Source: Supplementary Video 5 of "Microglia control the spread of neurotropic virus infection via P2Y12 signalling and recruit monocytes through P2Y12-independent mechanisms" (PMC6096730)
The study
The authors examine how microglia, the resident immune cells of the brain, respond to neurons infected with a neurotropic herpesvirus (pseudorabies virus, PRV), using mice, cell cultures and human brain tissue.

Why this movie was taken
It is the infected condition of a neuron-microglia co-culture; separate movies show uninfected co-cultures. Microglia from Cx3Cr1+/gfp mice were seeded on top of primary mouse embryonic cortical neuron cultures. Neurons were infected with the PRV strain BDL (PRV-Bartha-DupLac) 2 h before imaging began. Single panel: phase contrast (grey) overlaid with epifluorescence. Green is GFP, which marks the microglia; the legend describes no separate fluorescent marker for neurons or infected cells. Images were taken every 10 min on an inverted microscope; the recording covers 40 h, with a clock in hours printed at lower right. Scale bar 50 µm.

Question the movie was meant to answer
How do the shape, position and behaviour of microglia, and their interactions with surrounding cells, change or not change over time in a virus-infected neuronal culture?

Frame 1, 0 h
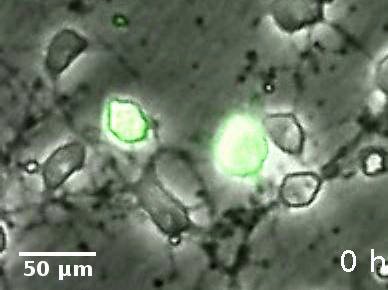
This culture pairs cortical neurons, the cells that PRV infects productively, with microglia, the brain's resident phagocytes. The microglia express GFP from the Cx3cr1 locus, which normally encodes the receptor for the neuronal chemokine fractalkine. In healthy brain, microglia survey their surroundings with fine, motile processes. Signals from damaged cells, such as extracellular ATP, can draw those processes, or the whole cell, toward the source, and dying cells may then be engulfed. The experiment asks whether infected neurons provoke such recruitment, contact or uptake.

At clock 0 h, about 2 h after infection, virus has probably entered neurons and begun early gene expression, but new particles and overt damage would usually come later. The frame fits this: most unlabelled cells, presumably neurons, keep firm, angular somata, some with attached processes. None can be identified as infected, because no marker reports the virus.

Two GFP-positive microglia are compact, with no long branches, as is common for microglia recently seeded in culture, so this shape alone is not evidence of a response to virus. One lies against an angular neuronal soma; the other sits a little apart. GFP glare exaggerates their size and could hide thin processes. A single frame cannot show whether that contact is targeted or chance.

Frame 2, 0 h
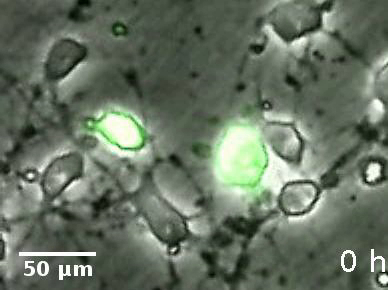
The microglia are already motile while the neurons hold still, so this looks more like surveying than a response to dying cells. The microglion lying apart has changed from a compact polygon to a tapered spindle and sent out a short, knob-tipped protrusion, roughly 10 µm beyond its former edge, into the neurite-rich area on the side away from the other microglion. Such an extension is probably driven by actin polymerising at the tip, while the narrowing cell body suggests the cell is polarising. It has not reached a neuronal soma, and one protrusion cannot separate a chemical cue from random probing.

The second microglion stays beside its angular neuron, with only subtle outline changes and faint GFP patches nearby that may be thin processes. Measured against that neuron, it has barely moved, because the whole field shifted together. The neuronal somata keep their shapes, with no visible rounding or lysis, as expected this early in infection.

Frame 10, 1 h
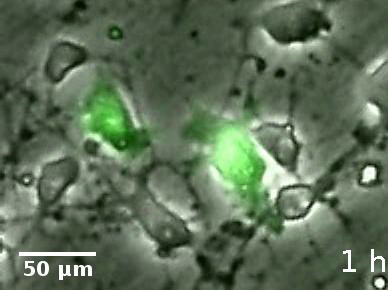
Both microglia are spreading and probing their surroundings, while the neuronal somata remain largely intact. The isolated microglion withdrew its knob-tipped protrusion, rounded up and briefly put out a spike on the opposite side. It then elongated along a new axis and abruptly flattened. That retraction weakens the earlier hint of polarisation and favours trial-and-error probing. Its GFP now looks dimmer and its bright phase halo has largely gone, probably because the thinner cell spreads its GFP over more area, not because Cx3cr1 expression fell. Actin-driven protrusion and stronger adhesion would explain this change.

The second microglion keeps its body beside the angular neuron but steadily extends a process of roughly 25 µm past the neighbouring small soma, toward a neurite bundle. A thin sheet also opens on its opposite side, supporting the idea that the faint patches were processes. Protrusion in several directions argues against one dominant attractant, and no engulfment is visible. Settling after seeding could produce the same behaviour without infection.

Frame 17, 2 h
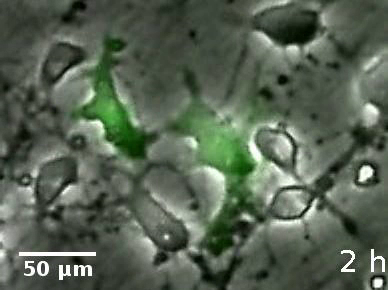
Both microglia keep probing, but their bodies stay roughly in place, which still looks like surveying rather than recruitment. The isolated microglion anchors its end near the elongated neuron while the opposite end repeatedly forks, withdraws and regrows, finally sending out a knob-tipped process of roughly 30 µm past the nearby soma without settling on it. Such cycles suggest local actin assembly competing with myosin-driven retraction.

The second microglion holds a thick, bright body for most of the hour, then flattens late, so its dimmer GFP again probably reflects thinning. It withdraws the sheet above its neighbouring neuron, and its opposite process swings away from the small soma, lengthening quickly at the end to overlie the dark, neurite-rich cluster. That may be touch or debris sampling; uptake is not visible.

The neighbouring neuron's flat, angular side becomes rounded as the microglion changes shape. Released mechanical contact could explain this; early infection stress is possible but unproven, and the soma remains intact.

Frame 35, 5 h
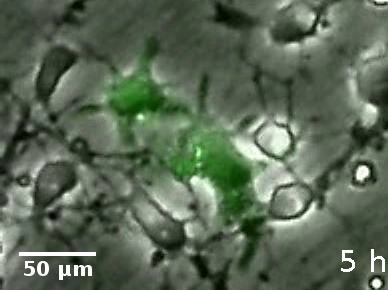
The microglia are still probing, but the isolated cell has begun to relocate, while several neurons start to round. It briefly broadens against the upper-left neuron, then releases it and throws out branches on the far side. Its body follows, ending roughly 20 µm from where it began, and the end anchored near the elongated neuron pulls in, leaving a compact cell with short radial processes closer to the second microglion. That order suggests protrusion followed by rear detachment, with no neuron clearly the target.

The second microglion makes its longest reach so far at about 3 h, sending a process of roughly 55 µm past the angular neuron and withdrawing it within about 20 minutes. Extension and retraction that fast favour exploratory, actin-driven probing over growth toward a lasting cue. Its body barely moves as other processes come and go around the elongated neuron and neurite cluster. Bright granules appear in it, perhaps vacuoles or ingested debris, although no uptake is visible.

The neuron beside it changes from teardrop to a round, phase-bright soma. A large neuron touching neither microglion also rounds, so released microglial contact is a weaker explanation than I suggested. At about 7 h post-infection, virus-induced cytoskeletal or adhesion changes are plausible, but culture stress remains possible.

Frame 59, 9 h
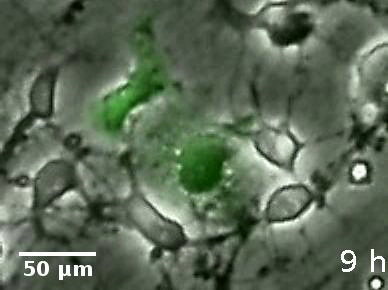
The second microglion is flattening into a broad, thin sheet around a thick centre, while the first probes without relocating further. By about 6 h the second cell's GFP is concentrated in a smooth oval dome, probably the nucleus and surrounding cytoplasm, though an underlying or internalised cell cannot be excluded. Over these four hours the dome also creeps roughly 13 µm away from the angular neuron, so the spreading cell is slowly translocating, although no neuron is clearly its target. Phase-bright granules line the dome's rim and persist for hours, fitting perinuclear vesicles such as lysosomes or lipid droplets, but uptake is not seen. Its thin processes come and go toward the neighbouring neuron, one reaching it at 9 h without engulfment.

That neuron regained its corners by 7 h, so its earlier rounding was reversible and is weak evidence of virus-induced damage. Another neuron, far from both microglia, instead contracts into a dark, compact soma, possibly infection stress at about 11 h post-infection or culture stress.

The first microglion repeatedly extends and withdraws a process away from its neighbour, finally elongating. No shared target is evident, so surveying remains the best reading.

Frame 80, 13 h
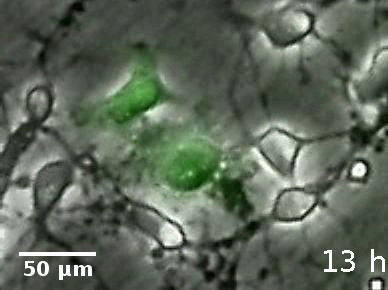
Neuronal somata are now changing shape more widely, about 15 h after infection, while both microglia stay nearly in place. The elongated neuron beside the second microglion keeps its outline until after 12 h, then quickly develops a swollen, phase-bright end. The slender neuron at the far left rounds above a narrow neck. Swelling or loosened adhesion could follow viral disruption of cytoskeleton and ion balance, but culture stress is possible and neither cell has visibly burst. The dark, contracted neuron I flagged at 9 h gradually re-expands, so it was not dying.

The second microglion keeps its dome while a dark, faintly GFP-positive patch condenses between it and the neurite cluster from about 10 h. This may be a thickened, ruffling lamella or neurite debris being gathered; several bright granules now sit beside it, but uptake is not visible. Its process toward the neighbouring neuron has withdrawn.

The first microglion forks, retracts and broadens, without moving onto the altered neurons, so directed recruitment remains unsupported.

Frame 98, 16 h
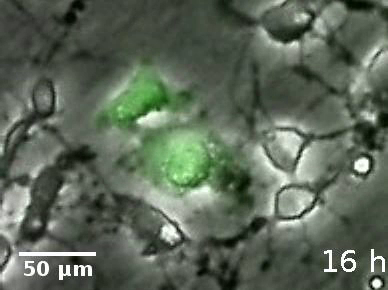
The elongated neuron beside the second microglion is degenerating, about 15-18 h after infection, but it does not burst. Within half an hour its swollen, phase-bright end turns granular, then a dark bleb bulges out, lasts about an hour and collapses at about 15 h into a small angular scrap. The soma beside that scrap keeps its outline and its refractile inclusion, although its neurite thins and is lost. A bleb that inflates and deflates while the soma persists suggests local failure of membrane-cytoskeleton attachment and volume control rather than lysis. Productive infection is a plausible cause, though culture stress remains possible. The teardrop neuron at lower left shrinks more slowly into a dark, narrow soma, while the neuron nearest the microglia stays intact, so damage is not synchronous.

Neither microglion moves onto the degenerating neuron. The second has crept about 40 µm from its starting place, away from the angular neuron and nearer this one, but most of that drift came before the swelling, so it was not a response to visible damage. It sends a thin process leftward around 14 h, toward a small dark body rather than the neuron, then largely withdraws it. The dark patch beside it keeps changing shape, favouring an active lamella over inert debris. Its dome ends brighter and more granular, possibly from thickening or vesicle accumulation; uptake is still not visible.

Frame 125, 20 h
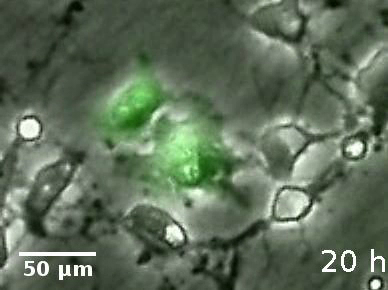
The second microglion is sweeping a lamella across the gap toward the neurite bundle without moving its body. Its dark patch branches and mostly retracts by about 18 h, then a thin, GFP-positive sheet fans out to the bundle by 19 h and narrows to a short process by 20 h. This cycle confirms an active lamella, probably driven by actin, and argues against inert debris being gathered. The dome becomes less sharply bounded, but uptake is not visible. The first microglion withdraws its side arm and becomes a compact oval.

About 21-22 h after infection, the slender far-left neuron rounds into a phase-bright sphere, suggesting loss of adhesion; its smooth outline without blebs leaves open whether it is dying or only rounded. The triangular neuron loses its upward neurite and develops a flattened, grey side. Infection could cause both changes, yet neither microglion relocates toward them.

The elongated neuron shortens into a smooth, bounded oval with its refractile inclusion, so it is still degenerating without bursting.

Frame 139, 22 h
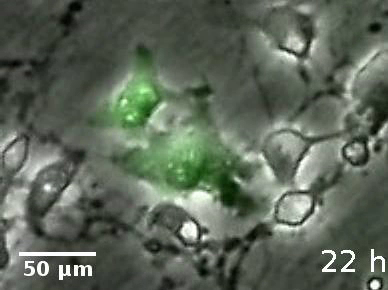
The second microglion makes its first clear contact with the degenerating oval neuron, at about 22 h, 24 h after infection, while its body stays in place. GFP-positive processes touch the neuron's near edge, lie across its left half for one or two images, then lift off. Over the next half hour the soma's left end is drawn in and a notch appears beside it. The microglion may be sampling the cell surface or nibbling its edge, but shrinkage of a dying soma could look the same and no whole-cell engulfment is visible.

The microglion is also probing elsewhere. Its lower process holds for most of the interval near the angular soma and neurite bundle, while a sheet on the opposite side fans toward the debris-strewn area by about 22 h and soon pulls back. A narrow, dark-tipped arm then grows on the first microglion's side. Lasting extension in one place and rapid turnover elsewhere suggest local differences in adhesion or actin assembly. The first microglion narrows behind a lengthening process.

The nearby neurite bundle becomes more clumped, probably from contraction or degeneration. The far-left sphere turns angular, then within ten minutes an elongated soma lies 15-20 µm away. If it is the same neuron, as that gradual change suggests, its rounding was reversible or it was pulled along its neurite.

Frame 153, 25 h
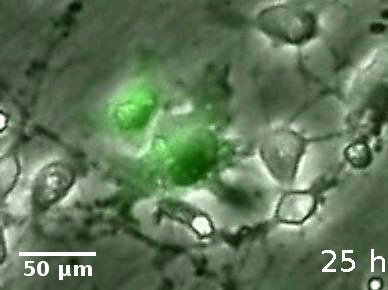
The oval neuron beside the second microglion is shrinking fast, about 24-27 h after infection, and the microglion touches it again as it does so. At about 24 h a GFP-positive process sweeps across its left half for roughly ten minutes. When the process lifts, the soma, a pale wedge before, is dark and compact, and by 25 h it has thinned to a shrivelled strip with a ragged left end, keeping its refractile inclusion. GFP-positive processes come back to the strip once or twice. Contact and shrinkage coincide, so piecemeal nibbling is plausible, though a soma collapsing by itself would look similar and no complete engulfment is visible.

Nearby, the beaded neurite running downward from the bundle largely disappears by about 24 h, fitting axon fragmentation or retraction. Virus is a plausible cause. The triangular neuron instead broadens into a smooth oval, and the lower-left neuron becomes shorter and rounder, so the neurons remain out of step.

The second microglion keeps its body in place while a sheet spreads into the debris-strewn area. Its opposite arm forks and regrows, and its lower-right process shrinks. From about 24 h its dome enlarges into a smooth, phase-dark oval with granules pushed to its flanks, perhaps from cytoplasm gathering around the nucleus; a large internal compartment cannot be excluded. The first microglion stays compact, its upper process fading.

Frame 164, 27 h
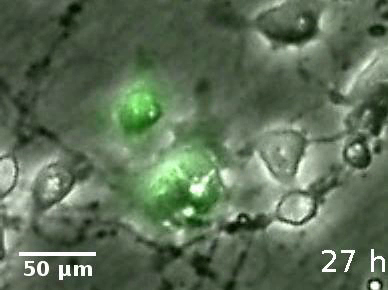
The second microglion now probably engulfs the degenerating neuron beside it, about 29 h after infection, the movie's first strong sign of whole-cell uptake. Its GFP-positive processes first outline the ragged end as a small loop, withdraw, then return as fine strands, while its body stays put. In zebrafish brain about 40% of microglial phagocytic cups fail to close (PMC9674339), so the withdrawn loop may be an aborted attempt. Shortly before 27 h the microglion's processes wrap the remnant more fully, with a GFP-positive rim on the far side of the refractile inclusion, which looks like a forming cup. Within the next ten minutes the body moves roughly 20 µm onto the remnant, its lower-right process and side sheets pull in, and the neuron is no longer visible outside it.

The repeated contacts suggest recognition, perhaps of exposed phosphatidylserine, followed by actin-driven phagocytosis. Bright refractile material appears within the rounded cell, but similar patches flickered over the dome before the move, so this is weak evidence of cargo. The microglion could still be lying over the remnant, since this view cannot prove internalisation. The neuron swelled and blebbed hours before it was first touched, so uptake looks like clearance rather than the cause of death.

The first microglion stays compact, sending only a brief process toward its neighbour. The triangular neuron remains intact, although the small angular soma below it rounds.

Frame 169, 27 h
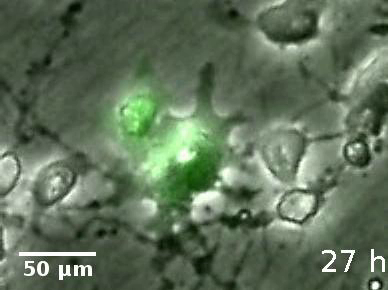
The second microglion pulls back from the place where it covered the degenerating neuron, and nothing recognisable of that neuron remains there. Material merely lying underneath would have been uncovered, so the empty site is the best evidence yet for uptake, about 29-30 h after infection. Within an hour the body returns about 15 µm toward the first microglion, close to where it sat before the move. The refractile cluster travels with it, briefly resolving into two stacked bodies before ending near its centre, as swallowed cargo would. Cargo stuck to the surface could also be dragged, and because bright patches flickered over this dome before the contact, the cluster alone would not prove ingestion.

A stout process regrows on the leading side and then persists, with concave edges at its base that suggest an adherent, tensed cell. A low sheet spreads briefly toward the far-left neurons and withdraws, while a granular tail still reaches the bundle. The pale round body left beside that tail may be a bleb, debris or a bright gap between processes.

The first microglion extends a short process toward its neighbour, withdraws it and rounds up. The triangular neuron remains intact.

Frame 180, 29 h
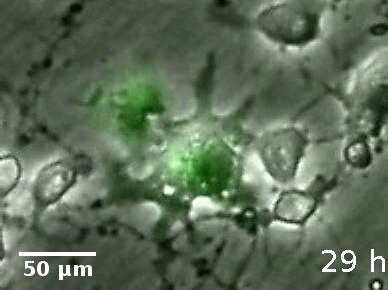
The second microglion has stopped moving and spread out, and it is probably breaking up or redistributing the material it took in, about 30-31 h after infection. The central refractile cluster shrinks and shifts between the upper and lower sides of its dome. By 29 h one small, ring-like refractile body remains on the dome's upper side, while scattered bright granules have appeared around the periphery. This suggests vesicle trafficking and perhaps phagosome fission or digestion, though particles leaving the cell or shifting focus could look similar.

At about 28.5 h its upper edge briefly spreads up against the first microglion, then draws back, with no visible transfer of material. Its stout process persists, while a ruffling arm near the triangular neuron repeatedly reshapes without engulfing it. A broad lamella extends late toward the far-left neurons. Concave edges between these anchored processes fit an adherent cell under tension, and the pale body near its tail now looks more like a bright gap there than a bleb.

The first microglion stays compact until the end, then abruptly flattens and sends a ragged process away from its neighbour. The triangular neuron remains intact, and the small soma below it regains corners, so its rounding was reversible.

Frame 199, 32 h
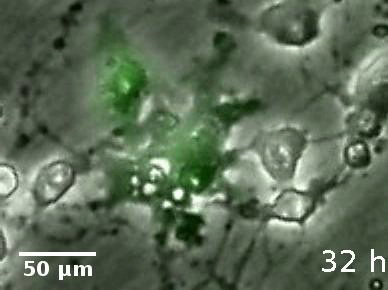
The second microglion is probably gathering and processing its cargo, about 32-34 h after infection. Round, phase-bright vesicles grow from one prominent body to a cluster of several between its dome and the far-left neurons. Meanwhile a small refractile body leaves the dome's upper side, passes along its left flank by about 31 h and appears to join that cluster. This directed path within the cell favours internal transport, perhaps phagosomes meeting lysosomes, over the particle loss I considered earlier. Lipid droplets could look similar, and digestion itself is not visible.

The body stays put until the last half hour, when the dome dims, probably by thinning, and dark ruffling lamellae thicken over the neurite bundle and near the triangular neuron, while the stout process lengthens to a knobbed tip. The cell has thus resumed probing, perhaps sampling neurite debris, without abandoning its cargo.

The first microglion withdraws its ragged process, then repeatedly extends away from its neighbour, and its body follows by roughly 15 µm, widening the gap between the two cells. The triangular neuron remains intact; the small soma below it becomes flatter and more stretched.

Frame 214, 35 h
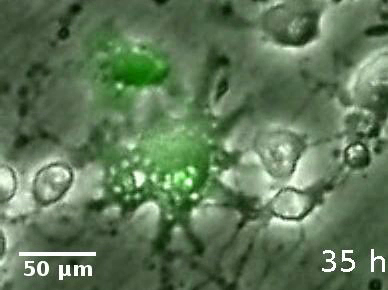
The second microglion is probably breaking much of its cargo into smaller compartments, about 34-37 h after infection. Its few large, phase-bright vesicles persist until about 34 h; within the last hour most give way to dozens of small granules clustered below the dome and toward the far-left neurons, leaving one large, irregular refractile body beside the dome. This would fit phagosome fission and lysosomal processing, though new lipid droplets could look similar. A GFP-rimmed vesicle appears briefly near the lower margin, suggesting cytoplasm wrapped around an inclusion, which modestly supports internalisation.

The cell stays in place as its dome broadens. The dark lamella over the neurite bundle shrinks to two slender processes, and the arm near the triangular neuron thins. The stout process repeatedly reshapes, ending beside a small lens-shaped dark body that may be debris or a process fold.

The first microglion broadens, ruffles away from its neighbour, then contracts into a brighter oval. It now carries granules too, but no uptake is seen. The triangular neuron and the small soma below it stay intact, so clearance remains selective or simply local.

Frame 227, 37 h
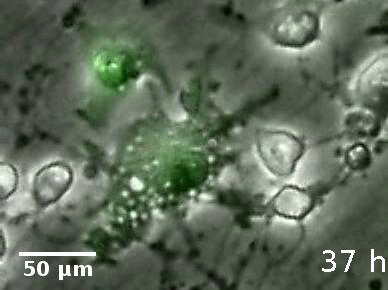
The second microglion is redistributing its granules while it resumes broad probing, about 37-39 h after infection. One large, irregular refractile body stays left of its dome throughout, and may be a resistant cargo remnant or a lipid-rich compartment. The smaller granules spread around the dome, then late in the interval many fill a thick, dark-tipped process growing toward the lower left, which suggests that vesicles travel with cytoplasm into new protrusions.

The cell briefly ruffles over the neurite bundle, then withdraws its paired lower processes by about 36 h. Its upper arms repeatedly regrow between concave edges. The lens-shaped dark body disappears and a GFP-positive leaf later forms nearby, favouring a process fold over debris.

The first microglion stretches away, then rounds up with a thin process reaching toward its neighbour. The upper-right neuron shrinks and turns phase-bright and granular, possibly from infection stress, but neither microglion approaches it. The triangular neuron remains intact.

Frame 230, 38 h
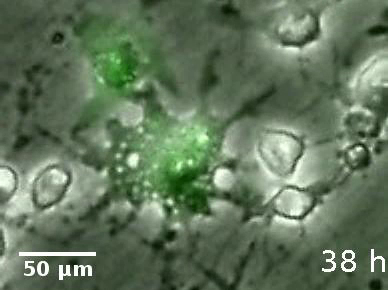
The second microglion quickly abandons its lower-left extension and draws the contents back, about 39-40 h after infection. Within about 10 minutes the granule-filled process pulls in, and its granules reappear beside the dome. Their return with the retracting cytoplasm supports their being inside the cell, probably as lysosomes, phagosomes or lipid droplets. A forked process briefly reaches toward the neurite bundle and also fails to persist, so the cell is still probing locally, without relocating.

Refractile patches now shift over the dome while the large irregular body persists to its left, consistent with a slowly processed remnant. The patches could be rearranged vesicles or surface ruffles; no new uptake is visible. A bright round area sharpens on the side facing the triangular neuron, perhaps a gap between processes or a vacuole.

The first microglion re-spreads, fanning away from its neighbour and then partly withdrawing, while thin processes between the two may touch. The triangular neuron stays intact, and the granular upper-right neuron remains unapproached.

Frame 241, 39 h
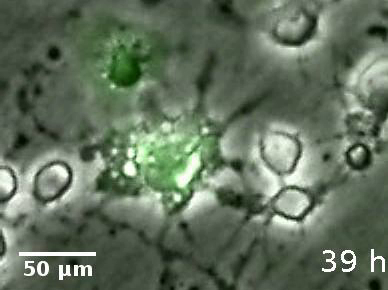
The second microglion is still remodelling its surface around old cargo at about 40-41 h after infection. Refractile patches flare over its dome, give way to a smooth oval, then return as a bright rod roughly 25 µm long on the side facing the triangular neuron. Such rapid turnover favours actin-driven ruffles or folds over stored cargo, like the flickers seen over this dome before it took up the neuron. The body left of the dome persists and resolves into larger and smaller parts, making it the better candidate for a slowly processed remnant; lipid remains possible.

A granular process briefly nears or touches the triangular neuron, then withdraws without engulfing it. That neuron becomes more oval but stays intact. The bright round area between them fades to background, favouring a gap over a vacuole.

The first microglion quickly extends a stout process toward its neighbour, withdraws it and contracts, leaving spiky granular edges. No new uptake or recruitment is evident.

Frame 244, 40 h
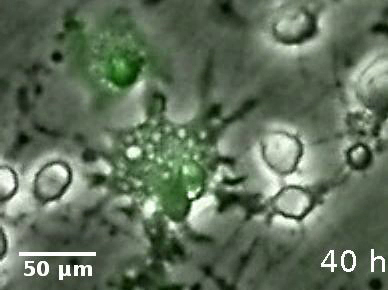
The second microglion is probably starting to shift its body toward the lower neurites, about 42 h after infection. It first pushes a granular process downward, which within about 20 minutes opens into a GFP-positive lamella roughly 40 µm below the dome. The dome, probably nucleus plus surrounding cytoplasm, then follows by about 20 µm. This protrusion-first order fits actin-driven polarisation with the nucleus pulled behind, although the cell's earlier extensions often failed.

The upper body meanwhile flattens into a thin area where dozens of separate vesicles become visible, so thinning may reveal existing lysosomes, phagosomes or lipid droplets rather than new ones. The bright rod breaks up and re-forms near the dome's edge, further favouring a surface fold; the large refractile body persists as candidate cargo.

The first microglion spreads a sheet away from its neighbour, whose looped process nearly reaches it. The triangular neuron and the soma below stay intact. Near the movie's end, then, both microglia remain motile, with one probable uptake and no clear recruitment; whether infection drives this needs the uninfected cultures.

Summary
Microglia survey a culture through cycles of actin-driven protrusion, adhesion and retraction, and can clear dying cells. Here two GFP-positive microglia began compact (0 h) and soon spread, branched and flattened. They kept remodelling for 40 h; the second crept about 40 µm away from the angular neuron in the first 16 h, and the first later moved 20-25 µm away from it. The neurons changed out of step: some rounded and recovered, while the elongated neuron near the second microglion swelled and blebbed at 13-15 h without bursting, became a smooth oval by 20 h and shrivelled by 25 h. The second microglion laid processes over that neuron at about 22 h and 24 h, and the soma shrank further after each contact. At about 27 h it wrapped the remnant, moved 20 µm onto it within ten minutes, then withdrew from an empty site, so it probably engulfed the neuron. Bright vesicles clustered beside its dome by 32 h, and dozens filled its spread body by 40 h, probably phagolysosomes or lipid droplets. By 40 h, 42 h after infection, the triangular, lower-left and upper-right neurons were also rounder, with fewer visible neurites. No marker identified infected cells. Both microglia still looked viable.

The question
The movie answers partly. Microglial shape clearly changes, from compact (0 h) to flattened with a central dome (9 h) to broad and vesicle-rich (40 h). Position changes slowly; the second microglion's creep brought it nearer the elongated neuron, but mostly before visible damage, so recruitment is not shown. Contacts are mostly brief; the exception is the neuron touched repeatedly from 22 h and gone at 27 h, although internalisation is unproven. Neighbouring rounded neurons remain outside the microglia at 40 h. Two uninfected movies from the same study help. In one, a microglion also flattens within about 5 h and a nearby neuron rounds, so neither change is specific to infection; in the other, a microglion travels over 200 µm in a few hours, farther than either cell here. No neuron is seen to be engulfed in either, but they cover only about 12 h and 7 h, shorter than the 27 h needed here. One event in two microglia cannot show that infection drives uptake.

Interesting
First, the second microglion took one neuron, after contacts that preceded further shrinkage, and left nearby rounded ones. "Eat-me" signals may appear only late in degeneration, or proximity may decide; in stroke models stressed neurons can expose phosphatidylserine reversibly and be spared or eaten accordingly (PMC8707068). Confidence is low, from one event. Live annexin V imaging with a fluorescent PRV and a neuronal membrane label, with and without phosphatidylserine blockade, would test this and show any nibbling.

Second, vesicles multiplied after the probable uptake, mainly from 34 h, and one large refractile body persisted for hours. Slow digestion or lipid storage could explain this. The accumulation is clear but its link to uptake is only moderately supported, because the first microglion also became granular without visible uptake. Labelled neurons, LysoTracker and a lipid dye would separate these.

Third, both microglia stayed motile while neurons degenerated, so microglia may resist productive infection or may simply not have been infected. Herpes simplex virus, a relative of PRV, replicates only weakly in mouse microglia (PMC5109551), which favours resistance. Confidence is low. Staining for early and late viral proteins, plus titration of virus from purified microglia, would distinguish these.

